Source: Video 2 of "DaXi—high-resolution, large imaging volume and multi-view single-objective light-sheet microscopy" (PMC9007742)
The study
The authors build a light-sheet microscope that uses one objective at the sample for both oblique illumination and detection, and test it on living zebrafish embryos and Drosophila egg chambers.

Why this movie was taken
It is a test on a large living sample. Ovaries were removed from Drosophila females 3 days after eclosion; the dissected egg chambers lie in culture medium in a glass-bottom dish. Usp10-Gal4 drives UAS-GFP.nls, a nuclear GFP, in germline cells (large nuclei) and somatic cells (small nuclei). Excitation 488 nm, one view, single untiled stack per time point. Colour codes depth, not different markers: blue is near the coverglass, red far from it (printed scale 0 to 179.4 µm). The imaged field is about 3,000 × 800 µm. The caption gives 342 time points 27 s apart (about 2.5 h); the figure legend says every 30 s for 3 h, and the printed clock reaches 171 min. The file opens with a title card; the last frame is dimmed outside some areas.

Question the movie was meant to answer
What can be seen of the nuclei of germline and somatic cells, at different depths and over hours, when many egg chambers are imaged in one field?

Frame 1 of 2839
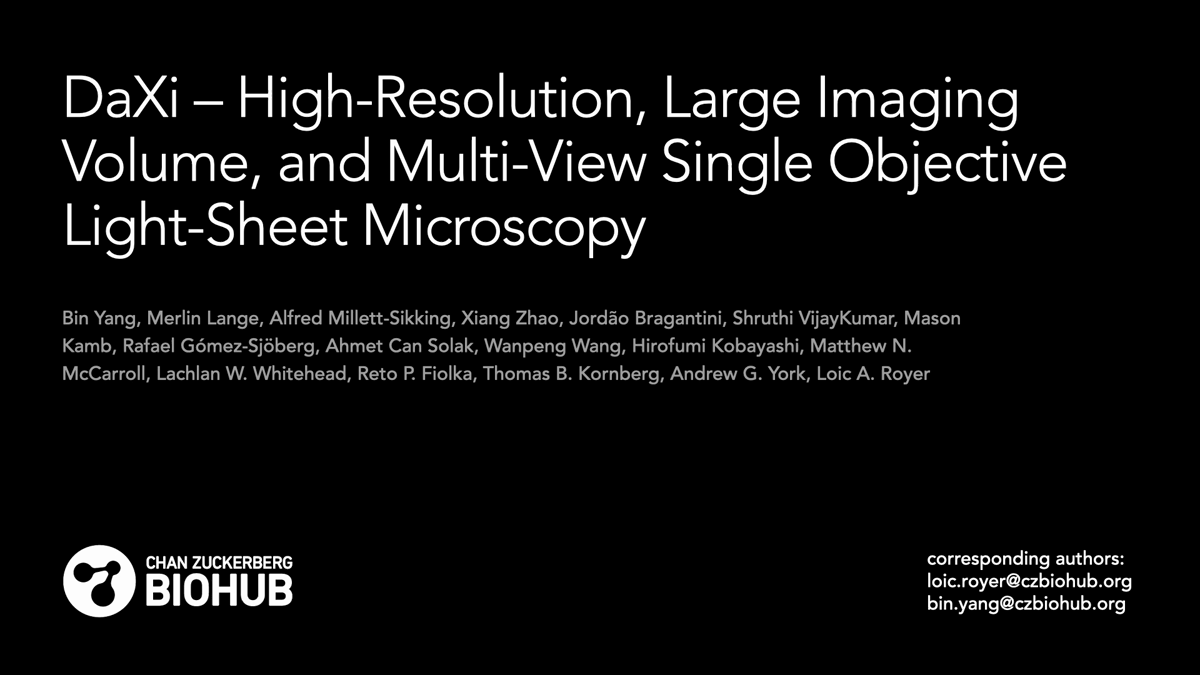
The Drosophila ovary is a set of ovarioles, each a chain of egg chambers that are progressively older away from the germarium. From other work, each chamber holds a cyst of 16 germline cells joined by ring canals: 15 nurse cells and one oocyte, wrapped in an epithelium of somatic follicle cells. The nurse cells endoreplicate, so their polyploid nuclei become huge while they make RNA, protein and organelles for the oocyte, whose own nucleus stays in meiotic arrest. Follicle cells divide until about stage 6, then endocycle more modestly, and later pattern the egg and secrete its coverings. A muscle sheath around the ovariole can contract and shift whole chambers, even after dissection.

Here Usp10-Gal4 drives GFP.nls, which should mark nuclei of both lineages, with size separating nurse cells from follicle cells. Brightness will report driver activity and nuclear import together, so loss of signal could mean a leaky nuclear envelope as well as low expression. Over two and a half to three hours, large growth is unlikely, but cell movements, nurse-cell dumping or tissue contraction could be caught.

This frame is only the title card, so it shows no tissue and says nothing yet about the chambers' stage or health.

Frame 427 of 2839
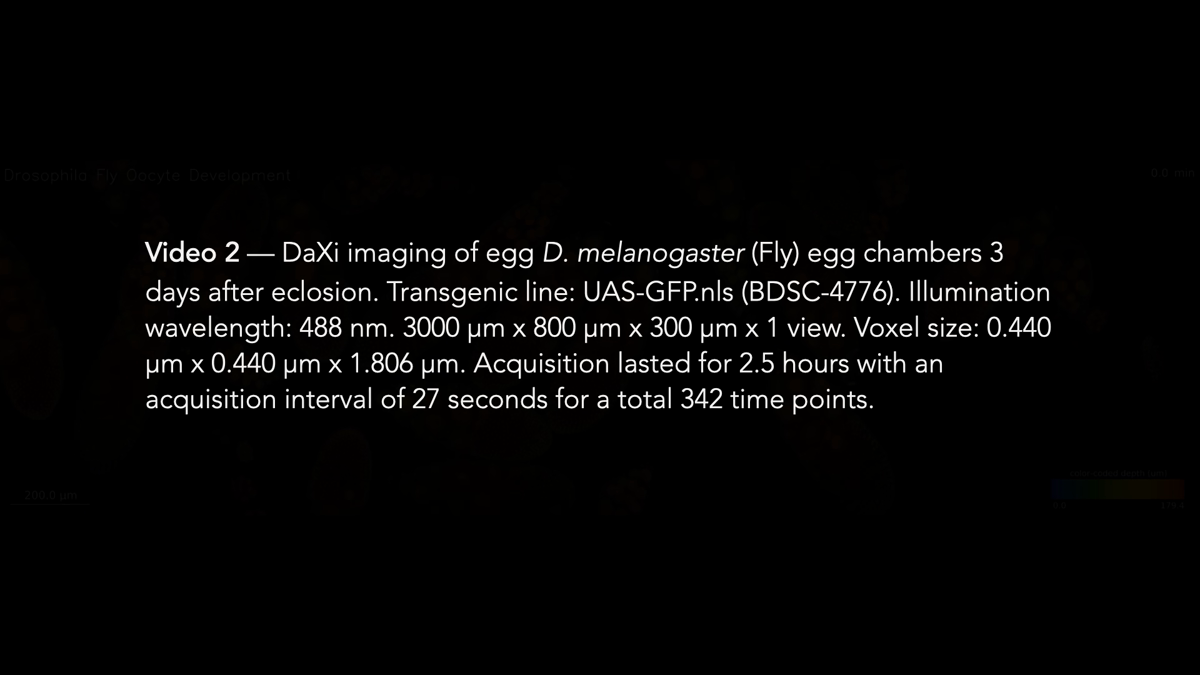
The egg chambers have not yet done anything that can be followed: the caption card still covers the field, and the tissue is only starting to fade in behind it as very faint rounded and oval outlines. These are probably whole egg chambers, but neither nurse-cell nor follicle-cell nuclei can be told apart, so their stages and health remain open.

The stated sampling does tell us which processes could be caught. One volume every 27 s may miss the course of a single muscle-sheath twitch, which lasts seconds and would appear as a sudden jump. It would follow slower events well. In other work, young chambers rotate as their follicle cells crawl along the basement membrane, at a fraction of a micrometre per minute, and late nurse cells empty into the oocyte over tens of minutes to a couple of hours. Voxels of 0.44 µm in-plane should be fine enough to track single follicle nuclei.

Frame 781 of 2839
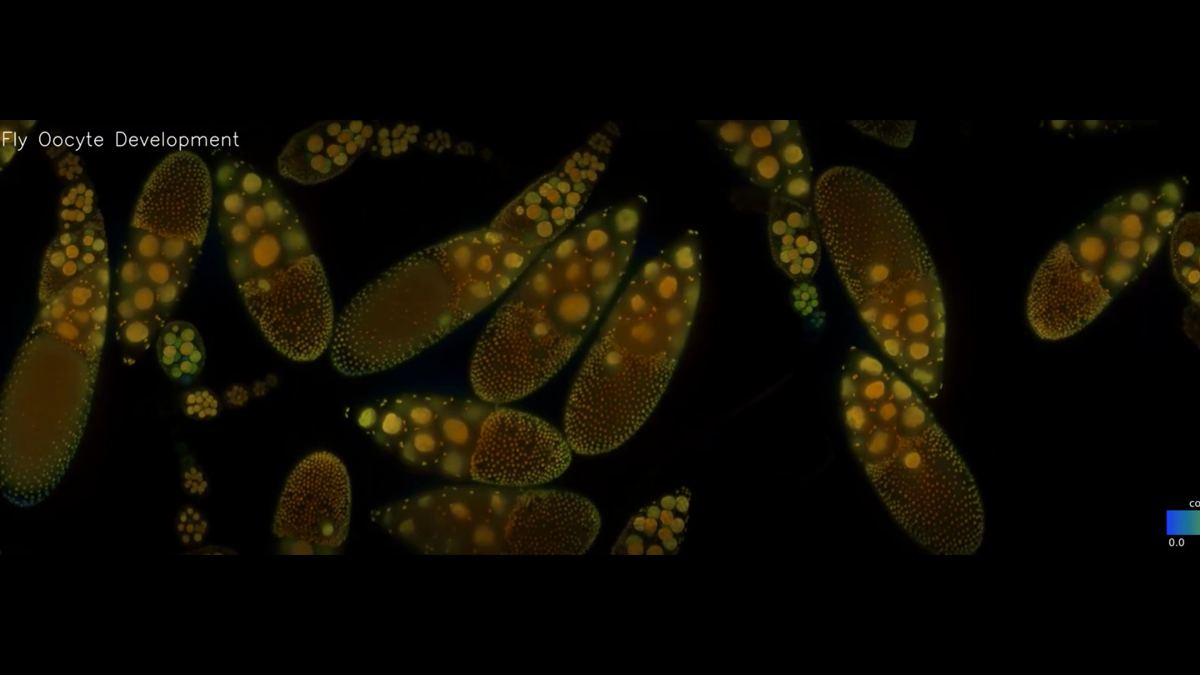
The most advanced egg chambers are slowly giving volume from nurse cells to oocyte over roughly the first 27 min (extrapolating the clock), while young chains are pulled about. In the large chambers, polyploid nurse-cell nuclei fill the anterior part. Small follicle nuclei pack over the oocyte, and scattered ones over the nurse cells are probably squamous stretch cells. With oocytes filling about half the chamber in several cases, these look near stage 10. A single compact nucleus at some oocytes' anterior margin is probably the oocyte's own. In the right-hand large pair and the leftmost of the three side-by-side chambers, nurse nuclei bordering the oocyte shift some 25–50 µm toward the anterior tip. The pair's nurse compartments shorten by about a tenth, and follicle nuclei over their oocytes begin to spread. A less advanced horizontal chamber keeps its border and follicle spacing, so this is not camera zoom, though oocyte swelling in medium could contribute. Nurse nuclei stay sharp, so rapid dumping has not begun.

A young chain at the upper edge, right of centre, enters and leaves the field. In the first 9 min, a small chamber among the left-hand chambers changes position and ends nearer the coverglass. Such jumps fit contraction of the muscle sheath, though passive drift could contribute.

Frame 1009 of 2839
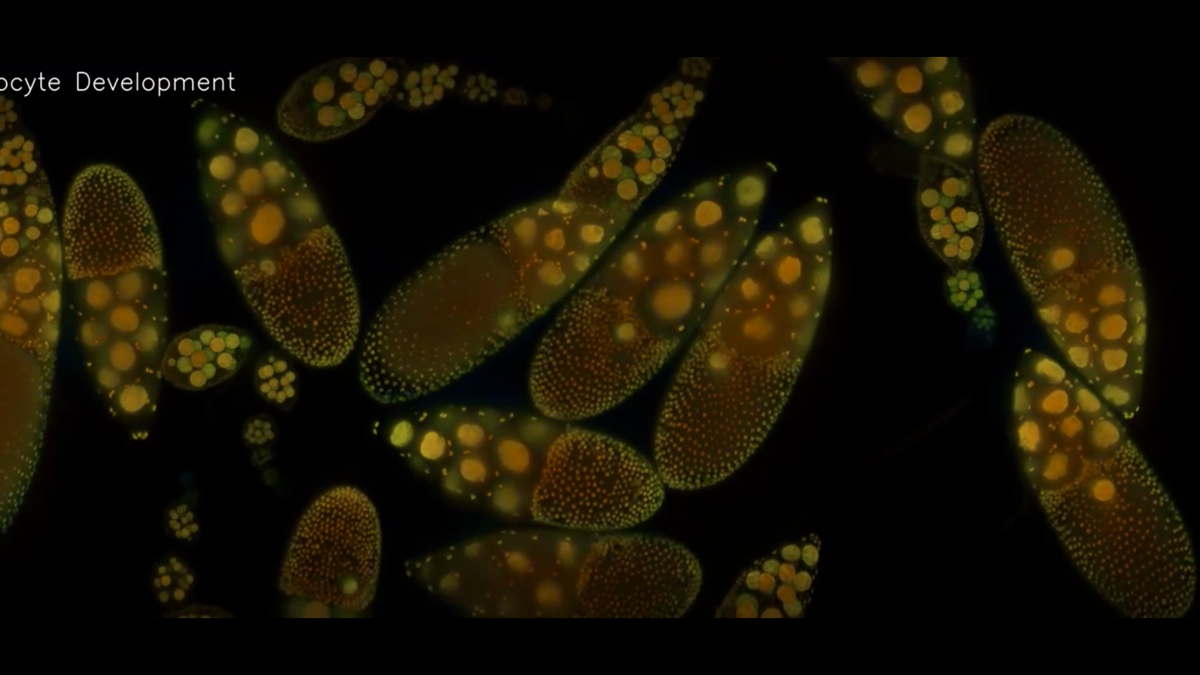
Whole chambers are being swung around while their germline stays intact, which favours forces from outside the follicle over remodelling within it. In the left-hand young chain, the small chamber turns from upright to nearly horizontal about 5 min into this roughly 19 min interval (extrapolated). It then moves farther from the coverglass, while its younger neighbours swing from trailing sideways to hanging below it. The adjacent stage-10-like chamber holds its tilt until midway, turns by about 15° within half a minute or so, and drifts about 10° further without a visible change in shape. Its anterior end lies beside the moving chain, so both may belong to one ovariole, pulled by its muscle sheath. Crawling follicle cells would instead spin a chamber about its own long axis. Relaxing dissected tissue remains an alternative.

The right-hand large pair keeps developing slowly. Its nurse-cell compartments shorten by roughly another twentieth and the follicle nuclei over the oocytes spread further apart, while the less advanced horizontal chamber does not change. Nurse-cell nuclei stay sharp, without GFP leakage, so this is gradual transfer or oocyte swelling rather than rapid dumping. The loss of the rightmost chamber is only camera framing.

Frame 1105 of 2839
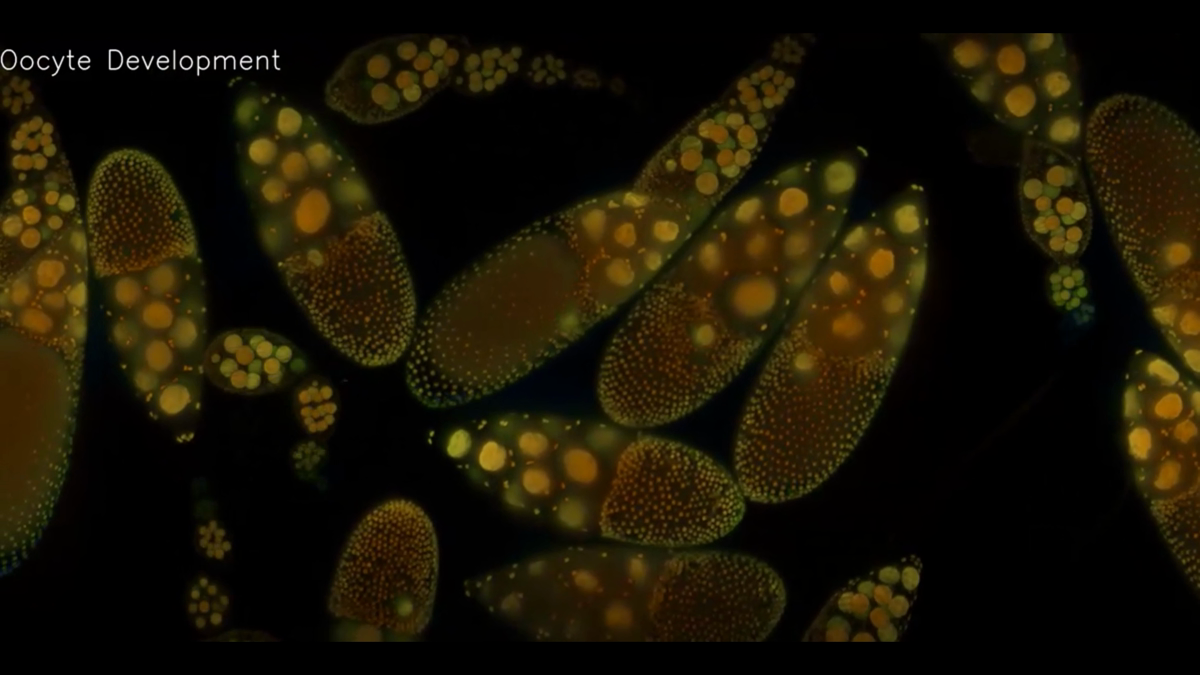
The muscle sheath is probably contracting repeatedly and moving the young chains back and forth. In the right-hand chain, the youngest visible chamber, which lies nearest the coverglass, fades or draws in beside its neighbour and then reappears, more than once in roughly 8 min (extrapolated). In the left-hand chain, the chamber below the nearly horizontal one alternates between a rounded and an elongated nuclear cluster, so it is probably being tipped rather than reshaped. These reversals weaken the relaxation alternative and suggest the earlier swings were partly snapshots of recurrent pulling. The two chains do not clearly move in step, which fits each ovariole contracting on its own rather than shared drift of the dish, but volumes half a minute apart cannot resolve a rhythm.

The left-hand stage-10-like chamber is pulled too. It slides some 50–80 µm toward its anterior tip about halfway through, then returns part of the way in steps, so the force reaches a large follicle as well as the young ones. The other large chambers make no comparable excursions. Their nurse-cell nuclei stay sharp, and any further oocyte growth is too slow to see in these minutes.

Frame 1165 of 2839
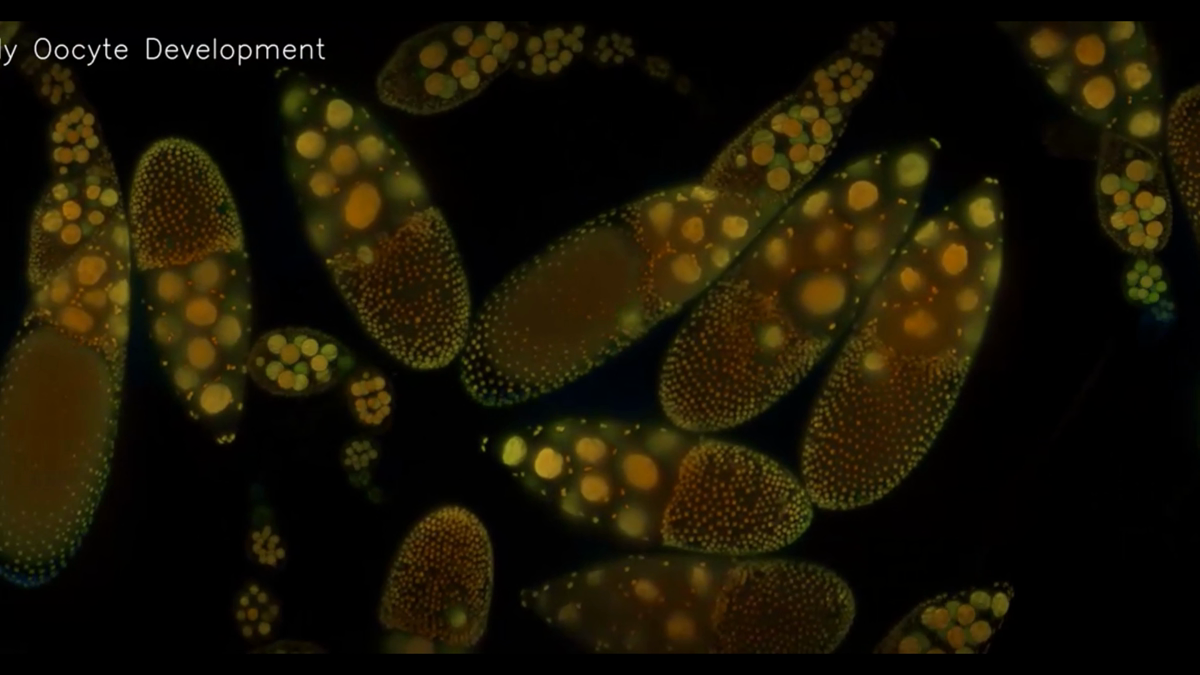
The ovarioles keep contracting, semi-rhythmically, and a large chamber is pulled along again. Within about 5 min (extrapolated), the right-hand chain shortens, pays out until a still younger, faint chamber trails beyond the youngest one seen earlier, then draws back in. As it extends, its younger members also shift in depth, so the chain is tilting as well as lengthening. The larger chamber at its head narrows slightly and stretches its nurse-cell cluster, then recovers, suggesting an elastic follicle under stress. In other work the ovariole sheath's muscle fibres encircle the ovariole, with none running lengthwise (PMC1526757), so a squeeze that pushes chambers along could act here as well as a pull.

The left-hand stage-10-like chamber slides toward its anterior end twice, by about 40–60 µm, up to roughly a seventh of its length, and returns each time, while the neighbouring small chamber rocks with it. Their shared timing strengthens the case for one ovariole. The two chains show no consistent common timing, as separate muscle sheaths would allow.

Nurse-cell nuclei stay sharp and oocyte proportions do not visibly shift in these minutes, so this movement triggers no dumping.

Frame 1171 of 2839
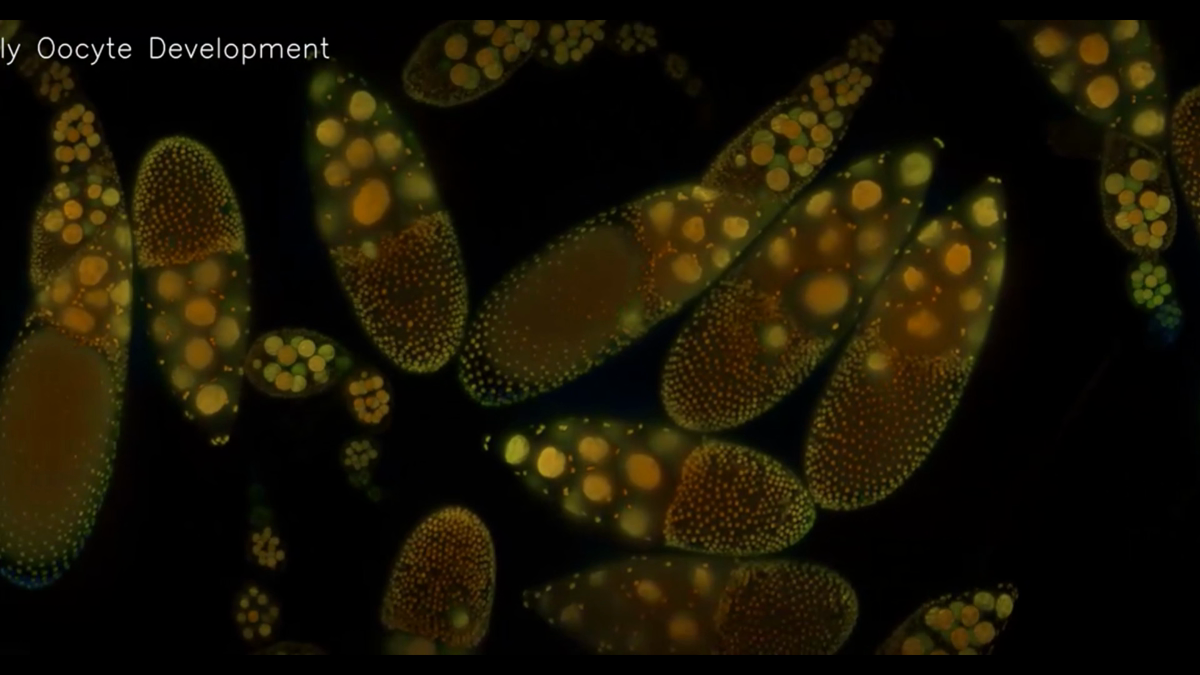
A third ovariole now appears to be pulled. The stage-10-like chamber beside the upper young chain pivots by about 6° around its posterior pole, swinging its anterior tip by nearly a nurse-cell nucleus's width. The young chain next to that tip shifts the same way, toward its own younger end. Tip and chain moving together suggest that one ovariole was drawn anteriorly, probably by its muscle sheath, though the connection between them is not visible. A push from the neighbour is possible but would not readily explain the shared pull.

The move is finished within about half a minute (extrapolated), a single volume, so its true speed is hidden. Nurse-cell nuclei, oocyte nucleus and follicle nuclei travel as a fixed pattern, so the chamber turns as a rigid body rather than its cells migrating. Elsewhere, the left-hand pair and right-hand chain shift only slightly. No dumping is visible.

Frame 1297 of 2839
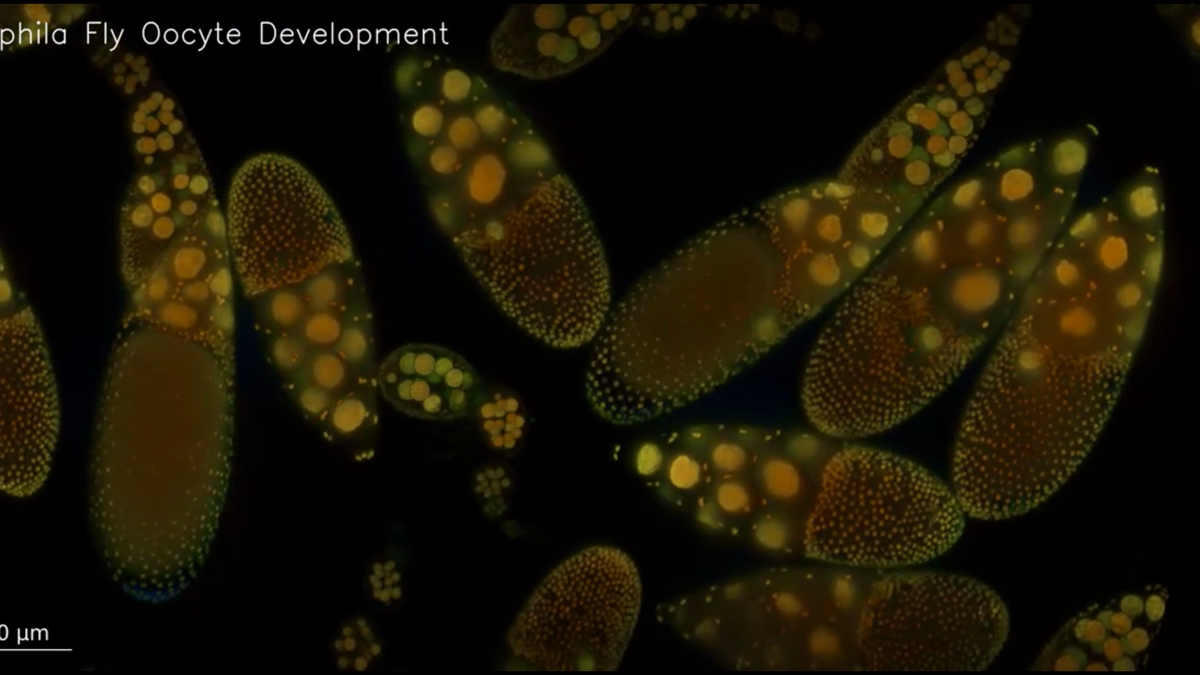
Several ovarioles in the left half of the field were pulled within the same few minutes of this roughly 10 min interval (extrapolated), while the three large, side-by-side chambers to the right held their arrangement. The left-hand stage-10-like chamber swings by about 18° further from upright within a minute or two, holds for about 5 min, then settles back by about 7°. Its anterior tip and the adjacent small chamber move out and largely return together, as members of one ovariole should, while its posterior pole stays displaced, so recoil is incomplete.

The chamber beside the upper young chain reverses its earlier pivot and turns about 10° the other way; the chain follows its tip, strengthening their probable link. A chamber below tilts at about the same time. Such local synchrony qualifies my view that ovarioles act independently: contact or entanglement may pass one sheath's contraction to its neighbours.

Nurse-cell nuclei remain sharp and stretch-cell nuclei keep their pattern, with no visible dumping. The right-hand chain leaves only by camera panning.

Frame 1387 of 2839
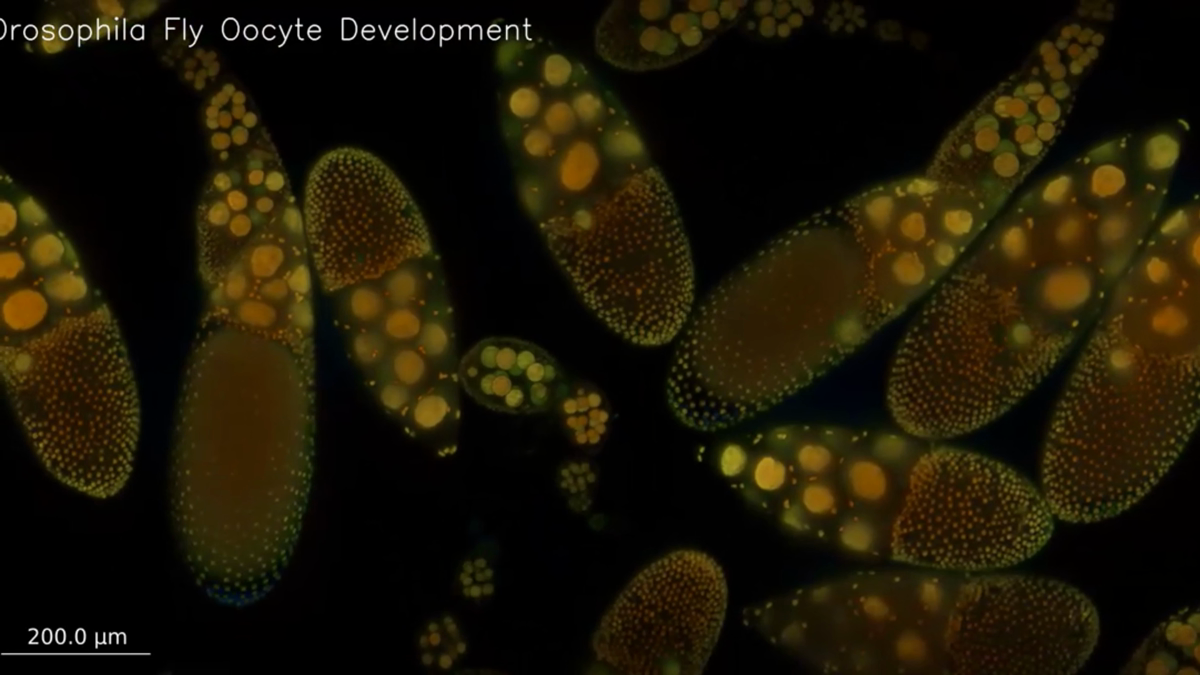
Muscle-sheath activity has mostly quietened over these roughly 7 min (extrapolated), leaving one modest movement. The chamber beside the upper young chain turns a few degrees back toward upright, carrying its anterior tip more than half a nurse-cell nucleus's width while its posterior pole barely moves. The chain shifts the same way, again suggesting one ovariole. The left-hand pair roughly keeps its angle, so its recoil stays incomplete over these minutes.

Two chambers deserve a staging correction: beside that left-hand pair and below the upper right chain, the oocyte far outsizes the remaining nurse-cell compartment, and its follicle nuclei lie sparser, as if the epithelium were stretched around it. These are probably past stage 10, with dumping under way or largely done. In other work, nurse-cell nuclei become leaky then, so GFP could contribute to the oocyte's diffuse glow, but yolk autofluorescence is equally plausible. Their oocyte boundaries, which advanced in the first half hour, do not measurably advance here, so any transfer has slowed or stopped.

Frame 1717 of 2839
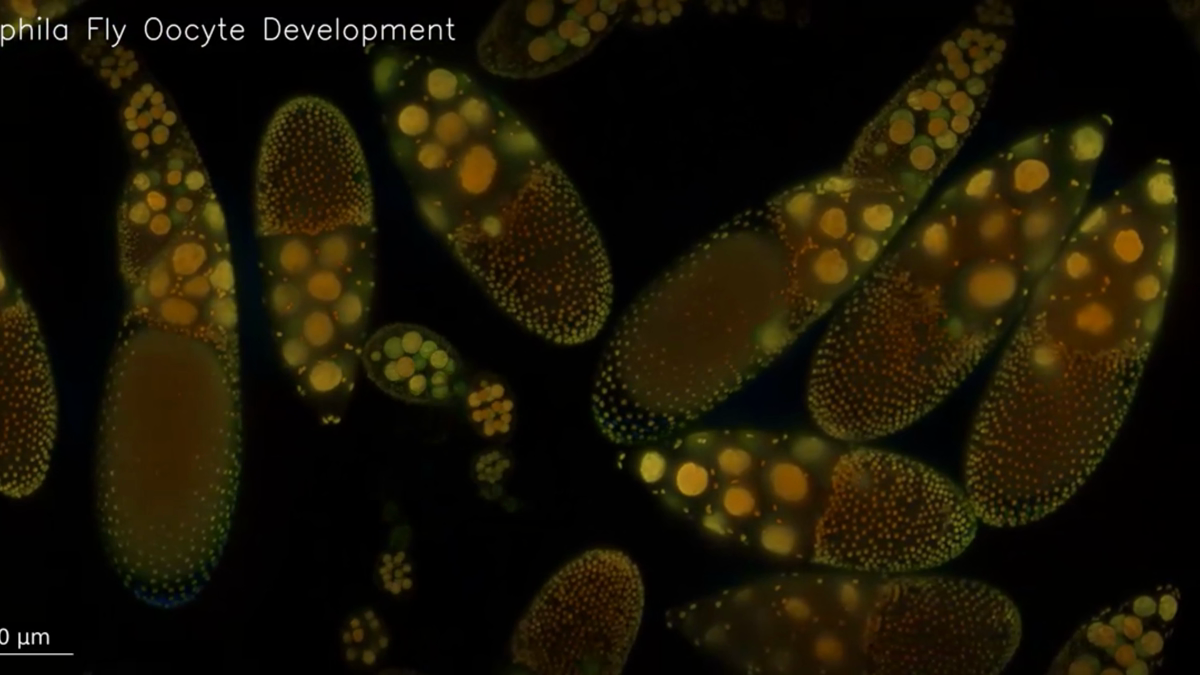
The ovariole containing the left-hand stage-10-like chamber is now being pulled and released over and over, as bursts of muscle-sheath contraction would do. In roughly 27 min (extrapolated) the chamber tilts to about 30° or more from upright and returns seven times, about every 2.5–5 min. Most tilts last only one to three volumes, so faster beats could be hidden between them. The small chamber mostly tips from nearly horizontal to steep, nearer the coverglass, with its younger neighbours hanging below it, and recovers as the large chamber turns back. That repeated shared timing strongly suggests one connected ovariole. Between tilts the chamber also settles closer to upright, from about 17–20° to about 5°, and creeps some tens of micrometres toward its posterior end.

The chamber beside the upper young chain tilts several degrees further midway through, its anterior tip moving tens of micrometres while its posterior pole stays nearly fixed. The chain shifts with the tip, this time away from its younger end, so the coupling works both ways.

In the two presumed post-stage-10 chambers, the oocyte boundary does not advance and the remaining nurse-cell nuclei persist in the same arrangement. If they are dumping, transfer has stalled or is too slow to see; arrest in culture is possible.

